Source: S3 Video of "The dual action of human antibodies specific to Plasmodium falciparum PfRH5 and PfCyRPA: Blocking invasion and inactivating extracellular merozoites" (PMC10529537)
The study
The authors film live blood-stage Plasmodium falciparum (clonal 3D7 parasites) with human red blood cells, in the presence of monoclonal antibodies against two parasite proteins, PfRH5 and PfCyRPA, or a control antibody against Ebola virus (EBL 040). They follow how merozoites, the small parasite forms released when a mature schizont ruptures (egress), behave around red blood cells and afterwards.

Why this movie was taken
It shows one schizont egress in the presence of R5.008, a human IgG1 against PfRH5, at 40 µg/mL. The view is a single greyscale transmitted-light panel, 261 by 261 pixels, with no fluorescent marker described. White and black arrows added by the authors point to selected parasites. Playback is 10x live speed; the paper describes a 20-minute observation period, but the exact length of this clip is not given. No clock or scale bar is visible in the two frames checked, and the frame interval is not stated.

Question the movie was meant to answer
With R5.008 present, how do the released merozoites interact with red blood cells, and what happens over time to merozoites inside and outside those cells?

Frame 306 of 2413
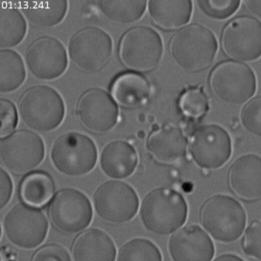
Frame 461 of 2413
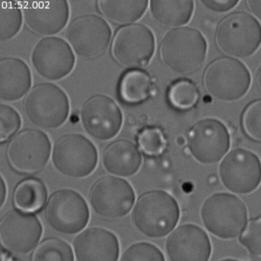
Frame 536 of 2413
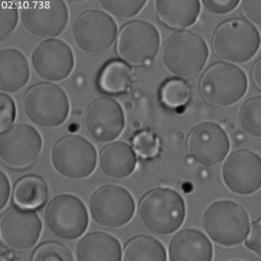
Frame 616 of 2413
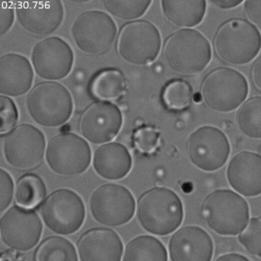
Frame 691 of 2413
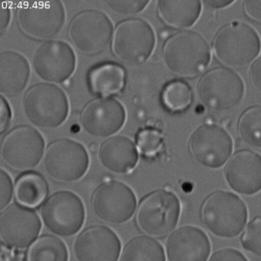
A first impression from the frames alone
The free parasites that turn irregular may come from a dark, settled class of released bodies, not from the bright roaming merozoites. Seen: from about 48 s several small dark-edged bodies lie at the egress site (207-306), and similar ones recur there later (871, 1309-1378). The body marked by the first black arrow is such a dark oval at 1341-1378 before it becomes a granule cluster. Bright compact bodies keep visiting red cells to the end (2411) with no visible shape change. Inference: parasites lying on the coverslip or in the egress debris may switch to ring-like development, while those still touching red cells stay compact. Contact history or surface attachment would then influence the switch. The alternatives are that dark versus bright reflects only focal height, or that the dark bodies are vesiculated host membrane.

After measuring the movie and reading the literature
Dark and bright free parasites swap appearance
Two of two free malaria parasites followed closely swapped between looking bright and looking dark, so the dark ones are probably not a separate kind destined to change shape, although why they swap was not proved and one of the two was mostly dark just before it was marked as changing.

What could not be proved comes first. The cause of the dark/bright swap is untested: there is no focal stack, and my substitutes for focus (agreement between two bodies, frame sharpness, a fixed particle) gave weak or no correlation. Nor could any body be followed from egress to its final form.

The first reader saw small dark-edged bodies where a malaria schizont had burst and asked whether these, rather than the bright merozoites visiting red cells, become the irregular ring-like forms. The dark bodies are there. As a stable class they do not hold up. Of two free bodies I followed, both reverse between bright and dark, 11 times in 59 points and 7 times in 27, often within 1.25 s. Neither stayed fixed in place.

One measurement favours the first reader: the arrowed body was bright in 11 of 15 points early and dark in 20 of 25 points over the 30 s before the arrow. That would fit a merozoite sinking before it changes. It had still been bright in 3 of those 25 points, and its link to the earlier bright phase has one uncertain step.

Bright bodies change too, in two cases. Here, one beside a red-cell rim appears to become a four-granule cluster, judged by eye. In the R5.004 movie, a stationary bright body elongates and splits while the dark body touching it remains compact. My shape correlations for that pair were not like for like, so the images carry the point.

Settling alone is not enough in the control-antibody movie: five of five settled dark bodies kept place and shape to the end of ten minutes. In the Cy.007 movie the same is seen by eye only, because the measurement failed its blank control. In the Cy.009 movie some settled bodies change and others look compact, without a reliable count.

The paper gives the likeliest driver. It plots transformation by antibody; with R5.008, 97% start, 70% become irregular and 32% complete, against 11%, 7% and 3% in controls. Compact leftovers are therefore expected. It states that red-cell contact is not required and that merozoites held on red cells by RON2L treatment also convert. Its fluorescence images show nuclei in ovoid and irregular bodies, though in other antibody conditions.

So the dark/bright difference is most probably an imaging effect of height or tilt, an inference from two bodies. A modest influence of surface contact on the speed of conversion is neither shown nor excluded.

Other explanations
1. A fixed dark class is the source of pseudo-rings: for, A was dark in 20 of 25 points before the arrow; against, 2 of 2 bodies reverse sign and 2 bright bodies (1 here by eye, 1 in S2) become irregular. About 5%.
2. Settlement alone is enough: against, 5 of 5 settled bodies in S1 stay compact. About 3%.
3. Settlement modulates speed when an active antibody is present: for, A turned mostly dark before its change, as settling would look, and the late compact bodies sit on red cells; against, A and B were still moving, and slow incomplete conversion explains the leftovers. No rate was measured. About 15%.
4. Red-cell contact protects: against, 1 bright body by a red-cell rim appears to become granular; the authors say contact is not required and RON2L-treated merozoites held on red cells convert. About 7%.
5. Dark bodies are host-membrane vesicles: against, reversal in 2 of 2; ovoid no-IgG bodies in S3 Fig carry GFP and Hoechst. Not tested by stain in this movie. About 4%.
6. Reversal from tumbling or refractive change rather than height: not separable here. About 20%.
Rivals 3, 4 and 6 overlap with the main explanation, so these do not sum to 100%.

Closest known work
PMC10529537 (opened): nearest; same movie and transformation, explained by antibody specificity and independence from red-cell contact. Left over here: only the note that dark/bright appearance is not a stable label in 2 tracked bodies, which is methodological.
PMC13212327 (opened, passages): review saying merozoite motility depends on substrate, citing Yahata 2021; about gliding, with no pseudo-rings in the passages returned.
PMC4687929, PMC11449297, PMC5349848, PMC6602525 (search results only, not opened): merozoite adhesins, attachment and PfRH5/CyRPA antibodies; the openings shown do not mention dark versus bright merozoites.
Contrast reversal of small transparent bodies through focus is established optics; my search found no merozoite-specific paper.

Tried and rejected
Automatic tracking jumped to red-cell rims; replaced by hand-anchored tracks. Bright-spot counts count cell rims and are discarded.
A check: S10 is uninformative, since the second seed landed on a bright structure and the intended blank scored 0.92-0.98, as high as the body; S10 is by eye only. The S2 dark seed moved between two bodies and is discarded. S4 shape correlation is not decisive: 2 of 7 bodies fall well below the blank's 0.66 maximum (to 0.27 and 0.24), while the other 5 drift between 0.61 and 0.99, with cells passing over; no count is claimed.
Kept frames have no near-duplicates and stable mean brightness, so repeated frames and lamp change do not explain the reversals. Tracking from egress was not possible. S5 was seen only as one sheet.

